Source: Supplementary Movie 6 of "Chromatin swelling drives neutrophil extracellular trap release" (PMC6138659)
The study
The authors isolate neutrophils from the blood of healthy donors, stimulate them to undergo NETosis, and follow single cells in real time with fluorescence and atomic force microscopy to study the physical side of the process.

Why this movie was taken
It is one of three single-cell examples (example cell 3) taken from a larger field, Supplementary Movie 3. The cell was stimulated with 100 nM PMA, a compound used to trigger NETosis. Chromatin is stained with the live DNA dye Hoechst 33342, shown in greyscale (bright = chromatin); the cell membrane is not labelled. Conventional wide-field fluorescence, one panel, a projected 2D view. About one frame per minute; the printed clock runs from 00:02:00 to 03:30:00 h. The paper counts time from stimulation, but it does not say whether this clock does. The temperature is not stated for this movie (probably 37 °C). Scale bar 10 µm.

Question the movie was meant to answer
Do the area, shape and brightness of the chromatin in a single stimulated neutrophil change over time, and if so when and how?

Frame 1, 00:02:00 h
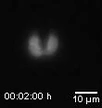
This neutrophil still has the segmented nucleus of a resting or just-stimulated cell: Hoechst-stained chromatin fills two elongated lobes, each roughly 5 by 9 µm, joined at one end by a fainter bridge and spanning about 13 µm. Neutrophils normally keep most of their DNA as silent, compact heterochromatin, inside an envelope poor in lamin A/C, and this supple, lobed nucleus probably helps them squeeze through tissue. The edges of both lobes are well bounded, so the chromatin appears still confined by the nuclear envelope. Cytoplasm, granules and plasma membrane are present but unlabelled, so the cell's outline can't be judged.

PMA bypasses surface receptors and activates protein kinase C directly. In other work, this drives NADPH oxidase to make reactive oxygen species, granule proteases such as neutrophil elastase reach the nucleus and clip histones, and PAD4 can citrullinate them, although how much PAD4 matters with PMA is debated. These changes loosen the chromatin, which swells, breaches the envelope and finally leaves the cell as a trap.

The experiment asks when this chromatin loses its lobes, expands and dims as the same DNA spreads out. None of that is visible yet; any early signalling would be invisible to a DNA dye.

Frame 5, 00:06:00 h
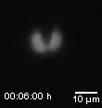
The neutrophil still holds its chromatin in the compact, two-lobed state, so the first minutes of this record show no step towards a trap. Both lobes keep their size, brightness and bounded edges, and the fainter bridge still joins them. The envelope is therefore probably intact, and the histones still pack the DNA tightly enough to keep the lobes apart.

The whole nucleus moves by about 2 µm over four minutes without deforming. In the larger field this cell was taken from, other nuclei shift by a bit under 1 µm in the same direction, so drift explains less than half and the rest, over 1 µm, is the nucleus's own movement. The cell is probably shifting its contents as it adheres and spreads, since PMA is known to promote integrin-mediated adhesion. Neutrophils that are actively crawling usually cover several micrometres per minute, so this is not vigorous migration.

If PMA has already activated protein kinase C and the oxidase, that signalling has not yet visibly altered the chromatin.

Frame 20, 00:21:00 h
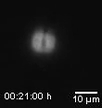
The neutrophil is drawing its two nuclear lobes together, the first clear change in nuclear shape, but its chromatin is not yet expanding. The lobes wavered until about 11 minutes, then closed steadily, with most of the closure between 11 and 19 minutes. By 21 minutes they lie side by side across a narrow slit, and the nucleus spans about 10.5 µm instead of 13.5 µm.

Each lobe remains roughly 5 by 9 µm, bounded and about 14% brighter, whereas spreading DNA should enlarge and dim. The envelope therefore probably still confines compact chromatin, and the lobes are being repositioned rather than merging. Other nuclei in the larger field brighten by only about 2% over this time, so Hoechst uptake explains little; chromatin stacked thicker as the nucleus closes, or better focused, is likelier.

Cytoskeletal rearrangement, perhaps as PMA makes the cell round up or change its adhesion, could push the lobes together. Loss of lobulation is a known early step in NETosis, so this may be its start, but a nucleus tilting or rotating would also look narrower in projection, and resting neutrophils reshape their nuclei too.

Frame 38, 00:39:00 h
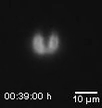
The neutrophil reopens its nucleus, so the earlier closure was reversible repositioning rather than the start of lobe loss, as I had suggested it might be. The lobes stay pressed together, shifting only slightly, until 33 minutes. They then swing apart within about three minutes and continue to open more slowly, reaching a U by 39 minutes with a gap of roughly 3 µm at the free ends. The chromatin bridge still joins them at the other end and acts like a hinge.

Each lobe stays compact, bounded and at least as bright as before, and if anything slightly narrower, so the chromatin is not swelling and the envelope is probably intact. Such quick bending suggests a still-supple nucleus moved by forces from outside it, probably an active actomyosin and microtubule cytoskeleton as the cell changes shape or adhesion. Rotation of a U-shaped nucleus could contribute to the apparent opening. If oxidants and proteases are already acting, they have not visibly loosened the DNA.

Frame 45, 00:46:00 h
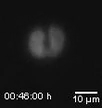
The neutrophil has begun to decondense its chromatin, the first real step towards a trap. Through 41 minutes the lobes stay compact. At about 42 minutes one lobe begins to widen and dim, and the other follows within a couple of minutes. By 46 minutes each lobe has grown from roughly 4.5 by 9.5 µm to 7 by 13 µm, with Hoechst signal down by about 40%. Area nearly doubles and total signal holds within about a tenth, which fits the same DNA spreading out better than bleaching or dye loss; defocus is unlikely because the edges stay well defined.

Histone clipping or modification has probably weakened DNA packing enough for the charged polymer to swell by taking up water. Such abrupt onset after a quiet period suggests a threshold was crossed. In fixed cells of this study, the lamin B1 shell ruptures as swelling begins, and in other work PMA drives lamin B disassembly through protein kinase Cα (PMC8899566), so a giving lamina may be that threshold. The cleft and bridge persist, so something still shapes the chromatin, perhaps envelope remnants or trapped cytoplasm. The envelope itself is unlabelled.

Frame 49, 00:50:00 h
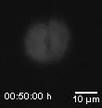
The neutrophil's chromatin keeps swelling, and the two lobes are merging into one rounded mass, so the nucleus is now losing its lobulation. The chromatin widens steadily from about 16 to 20 µm across, its outer edge advancing roughly 0.5 µm per minute. Area grows nearly twofold while the Hoechst signal falls by about another 40% and the total hardly changes, which still fits the same DNA diluting into a larger space rather than being lost.

Both lobes swell inward as well as outward. The gap closes at their free ends and the bridge end fills in, leaving a notch and a shallow dark furrow between them. That furrow may be a remaining envelope fold or trapped cytoplasm.

The projected area is now about three times that of the compact nucleus, more than an intact lamina would be expected to bear, so the chromatin has probably passed through a ruptured envelope into the cytoplasm. This stays an inference, because the envelope is unlabelled. At this width, chromatin probably occupies much of the flattened cell, as it does in membrane-labelled neutrophils from this study, where it swells until it meets the plasma membrane. Nothing has visibly been expelled.

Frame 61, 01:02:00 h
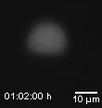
The neutrophil has stopped spreading its chromatin sideways, blended its two lobes into one mass, and then drawn that mass in. Until about 56 minutes the chromatin stays near 20 µm across while furrow and notch fade. The likeliest limit is the plasma membrane: in membrane-labelled neutrophils of this study, swelling chromatin fills the cell and halts there. Whatever separated the lobes, probably an envelope fold or trapped cytoplasm, is giving way.

From about 58 minutes the outline shrinks, fastest in the last two minutes, to roughly 16 by 14 µm with one flattened side. Area falls by about a third while Hoechst brightness rises by about half, so the DNA is probably retained and stacked deeper. The likeliest cause is the cell rounding up as adhesion and cytoskeleton fail, making the chromatin-filled body taller; its softer edges fit a thicker, partly out-of-focus object. The membrane-labelled cells also round up around their chromatin after this phase. True recondensation is less likely but can't be excluded in projection. The flat side may border displaced cytoplasm or a remaining attachment. No chromatin has visibly escaped, so the plasma membrane probably still holds it.

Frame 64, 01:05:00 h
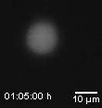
The neutrophil completes its rounding: its chromatin goes from a flat-sided mass to a nearly circular disc about 13.5 µm across. The quickest change comes in the first minute, when the corner between the flat side and one flank is drawn in and the width drops from about 16.5 to 14.5 µm; contraction then slows. That flank retracts nearly 4 µm in all, while the opposite edge moves outward by a little under 1 µm. Other nuclei in the larger field do not move, so this is the cell's own motion: it probably released its hold on one side and its contents slumped towards the side still attached. The flat side itself hardly shifts and simply rounds off, so it was a passing shape, perhaps kept by an attachment at the corner that let go.

Projected area falls by about a fifth as Hoechst brightness rises by about a quarter, which again favours retained DNA stacking deeper. A round outline suggests even surface tension around a soft, chromatin-filled body, with the plasma membrane probably still closed. Suspended neutrophils are typically about 9 µm across, so this cell is probably swollen or still dome-shaped, although blur exaggerates its width. No DNA has visibly escaped.

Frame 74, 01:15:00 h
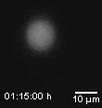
The neutrophil is settling into its rounded state: contraction slows almost to a stop, and its chromatin stays in one compact body. The mass narrows from about 13.5 to 12.5 µm, mostly by 70 minutes, and barely changes after 72. The flank that retracted earlier draws in about 1.5 µm more while the opposite edge stays put. Between about 67 and 72 minutes the whole body also slides by more than 1 µm along that quiet edge, although other nuclei in the larger field hardly move. The rounded cell is therefore loosely held and can still be pulled, or roll, over its attachment, rather than being pinned on one side.

Hoechst brightness rises by roughly a seventh as projected area falls by about the same fraction, again consistent with retained DNA stacking deeper.

The plateau suggests a temporary force balance, with swollen, charged chromatin pushing outward against a probably still-closed plasma membrane and whatever cortex remains. In other work, actin disassembles early in NETosis of adherent neutrophils (PMC7502743), which would leave the membrane bearing more of that load. Neither tension nor cytoskeleton is visible here. The smooth, faint halo fits out-of-focus light from a tall body better than escaping DNA, so release has not visibly begun.

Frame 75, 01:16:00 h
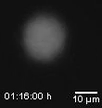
The neutrophil has probably just ruptured its plasma membrane and begun releasing its chromatin. After minutes of near-standstill, the chromatin jumps from about 12.5 to 18 µm across within a minute and its projected area slightly more than doubles. Its edge advances about 4-5 µm on the faster flanks but only 1-2 µm on the others, so the gap may have opened on the fast side, or residual anchorage may hold the slow side. The fast side is also the one the cell vacated while rounding up. Earlier swelling moved the edge only about 0.5 µm per minute. This abruptness supports the idea of compressed, charged chromatin pushing against a barrier that then failed.

Hoechst brightness falls only about an eighth, so total signal rises by roughly 70%, unlike the earlier dilution. More dye probably reaches and binds the DNA once the barrier is lost. Other neutrophils in the larger field gain total signal in the same way when their chromatin bursts, while intact cells only brighten slowly, so neither the lamp nor a focus accident explains it. Sudden swelling of a leaky but unbroken cell remains possible, because the membrane is unlabelled. The chromatin stays one soft, rounded cloud, with no strands visible.

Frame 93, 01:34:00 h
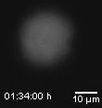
The neutrophil's chromatin goes on swelling after the sudden burst, but ever more slowly, as if approaching a new balance. The cloud widens from about 18 to 21 µm. About two thirds of that gain comes by 22 minutes past the hour, with only slow creep after 25. All sides advance by 1-2 µm, the faster flank a little more. A shallow dent persists beside the faster flank, perhaps where membrane remnants or attachment hold the DNA back.

Dye loading finishes first: in the first minute the chromatin brightens by about 7% even as it spreads, and total Hoechst signal climbs a further 15% by about 18 minutes past the hour, to roughly twice its level before the burst. From then on the total hardly changes. Over the whole interval area grows by about a third while brightness falls by about a sixth, so after the first two minutes the DNA is mainly being diluted.

This decay fits a tangled, charged polymer network that swells freely once released until its own elasticity and entanglement limit it. The chromatin stays in one coherent cloud rather than dispersing, and no strands are resolved. Rupture remains the likeliest reading, but a leaky, stretched membrane could also keep the outline this round.

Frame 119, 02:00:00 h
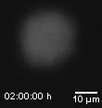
The neutrophil's chromatin is approaching its new balance, with slow creep over these 26 minutes. The cloud widens by nearly 2 µm, to roughly 23 µm. The growth looks lopsided, but nuclei across the larger field shift by about 0.4 µm the same way; once that drift is allowed for, both flanks advance by a similar amount, a little under 1 µm. The shallow dent largely fills out, leaving a gently flattened stretch. Whatever held the DNA back there is therefore probably yielding slowly, whether membrane remnants, an attachment or entanglement within the network itself.

Hoechst brightness falls by about a seventh while area gains about a sixth, and total signal changes by only a few percent, so slow dilution of retained DNA is still the simplest reading. Loss of a little DNA or dye would be hard to exclude at this scale.

The cloud stays coherent and rounded, with softer edges and no resolved strands. That fits a gel-like network near its swelling limit, still tethered to the cell remnant: its centre does not move relative to its neighbours. A leaky, stretched membrane around it remains possible, since the membrane is unlabelled.

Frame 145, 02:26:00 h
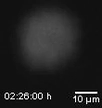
The neutrophil's chromatin remains one coherent cloud near its swelling limit, with only a slow loosening at its rim over these 26 minutes. The half-brightness width grows by less than 1 µm, to roughly 23.5 µm, while the fainter outer fringe spreads by somewhat more, about 1.5 µm in diameter. The previously flattened stretch becomes rounder. There is no second burst and no sudden loss of signal, and the cloud keeps its place among its neighbours once a 0.3 µm drift of the field is allowed for.

Hoechst brightness falls gradually by just under a tenth. With the area up by about 7%, this fits almost wholly retained DNA. The softening rim suggests that the outermost, least entangled chromatin is relaxing into the medium while the core holds together. A taller cloud lying partly out of focus would also blur the edge and dim the centre.

A tight membrane would be expected to keep a sharper boundary, so the gradual edge mildly favours an exposed, gel-like network, but a leaky membrane remnant can't be excluded.

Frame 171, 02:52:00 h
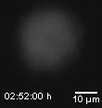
The neutrophil's chromatin has essentially reached its swelling limit: over these 26 minutes it stays one rounded cloud about 24 µm across, with no new burst, strands or detached pieces. The network's own elasticity and entanglement, perhaps with tethering to the cell remnant, probably balance the outward pressure of the charged DNA.

Hoechst brightness still drifts down by just under a tenth, without a step, and most of the rim dims slightly less than the core. Area grows by only about 4%, so sideways dilution alone no longer explains the fading, and total signal slips by about as much. In the larger field, other burst clouds fade too, whereas intact neutrophils go on brightening under the same light. A failing lamp is therefore excluded, and bleaching alone is less likely, although continuing dye uptake could hide it in the intact cells. Slow loss of dye or loosened DNA, or a tall cloud spreading out of focus, fits better, but no material is seen leaving.

The lack of further change suggests passive physical settling rather than continuing cell activity, although a DNA dye can't show whether any cell function remains, or whether a leaky membrane remnant still surrounds the cloud.

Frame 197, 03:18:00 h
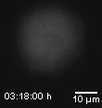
The neutrophil's chromatin stays at its swelling limit, a rounded cloud about 24 µm across, with no strands or detached pieces resolved over these 26 minutes. Hoechst brightness drifts down by a little under a tenth again, without a step. The faint fringe stays in place while the core dims, so the profile flattens slightly without real growth. Slight loosening or loss of DNA or dye could explain this, as could a tall cloud drifting out of focus; bleaching alone is less likely, because intact neutrophils in the larger field are still brightening.

The new information is how long the cloud lasts: about two hours after the sudden burst, the DNA still holds together. Very long chromatin fibres, mutually entangled and probably cross-bridged by remaining histones and cationic granule proteins, would resist dispersing even without a membrane. Extensive nuclease digestion would be expected to break up such a network, so little has probably occurred, although the slow fading can't exclude mild trimming. Nothing here requires a living cell; passive polymer physics is enough.

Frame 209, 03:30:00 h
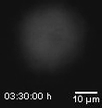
The neutrophil's chromatin stays at its swelling limit to the end of the record: one soft, rounded cloud about 24 µm across, with no new burst, strands or detached pieces. Hoechst brightness changes little over these 12 minutes. The cloud shifts by a little under 1 µm as a whole, one edge drawing back while the opposite edge advances. Nuclei and clouds across the larger field move together by nearly the same amount, so this is stage drift, and the released chromatin itself stays where it is, still held by the surface or the cell remnant.

Over the whole record, this cell's chromatin changed in stages: lobes moved reversibly, swelled from about 42 minutes, merged and rounded up, then expanded abruptly near 76 minutes and relaxed ever more slowly. The early lobe movements probably needed an active cytoskeleton. The later expansion fits passive swelling of charged chromatin, first confined and then released, although membrane rupture itself remains inferred.

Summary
The neutrophil packs its DNA in a supple, lobed nucleus. In other work, PMA triggers oxidants and proteases that loosen chromatin, turning it into a swelling, charged polymer. Here the lobes stayed compact for about 40 minutes, closing by 21 minutes and swinging open after 33, probably under cytoskeletal forces. From about 42 minutes the chromatin swelled and dimmed. By 50 minutes the lobes were merging, and the mass halted near 20 µm across, probably because it met the plasma membrane. From about 58 minutes it contracted and brightened, reaching a round body of about 12.5 µm by 01:15, which fits a cell rounding up with its DNA retained. At 01:16 it jumped to about 18 µm within a minute, probably because the plasma membrane ruptured, and total Hoechst signal doubled within about three minutes. It then relaxed ever more slowly to about 21 µm by 01:34 and 24 µm by 03:30. The late phase needs no living cell: swelling limited by network elasticity is enough. Envelope and membrane rupture remain inferences.

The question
Yes: this cell's chromatin changes in area, shape and brightness, in distinct stages. Two compact lobes (00:02) enlarge and dim from about 42 minutes (area nearly doubled and brightness down about 40% by 00:46), merge by about an hour, contract and brighten into a disc (01:15), then abruptly about double in area at 01:16. Slow spreading and fading follow (02:00, 03:30). The movie answers when and how the projected chromatin changes clearly. It answers why only partly, because membrane, envelope, cytoskeleton and height are unseen. One cell can't show how typical these times are, and in the larger field other cells burst at very different times. The clock may not start at stimulation.

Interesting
The lobes closed and reopened before any swelling. This could mean that the cytoskeleton still worked until shortly before decondensation. Confidence is moderate, since nuclear rotation could mimic it. Test with 3D imaging plus live actin and tubulin probes, and with myosin or microtubule inhibitors.

Total Hoechst signal roughly doubled at and just after the 01:16 burst, although area had changed roughly inversely with brightness before. Other cells in the larger field do the same when they burst, and intact cells do not. Dye access or binding probably increases when the membrane fails. Confidence is fairly high for the rise and moderate for its cause, as wide-field focus matters. Test by adding an impermeant DNA dye and a membrane label, and by z-stacks.

At the burst, chromatin went furthest towards the side the cell had vacated while rounding up, and least past the quiet edge. A gap on that side, or adhesive membrane left on the surface there, may steer where chromatin goes. Field drift is too small to explain this, but confidence is low, because the rounded cell also slid along its quiet edge and this is one cell. Test with adhesion imaging (such as interference reflection), membrane labelling, and micropatterned or non-adhesive surfaces.

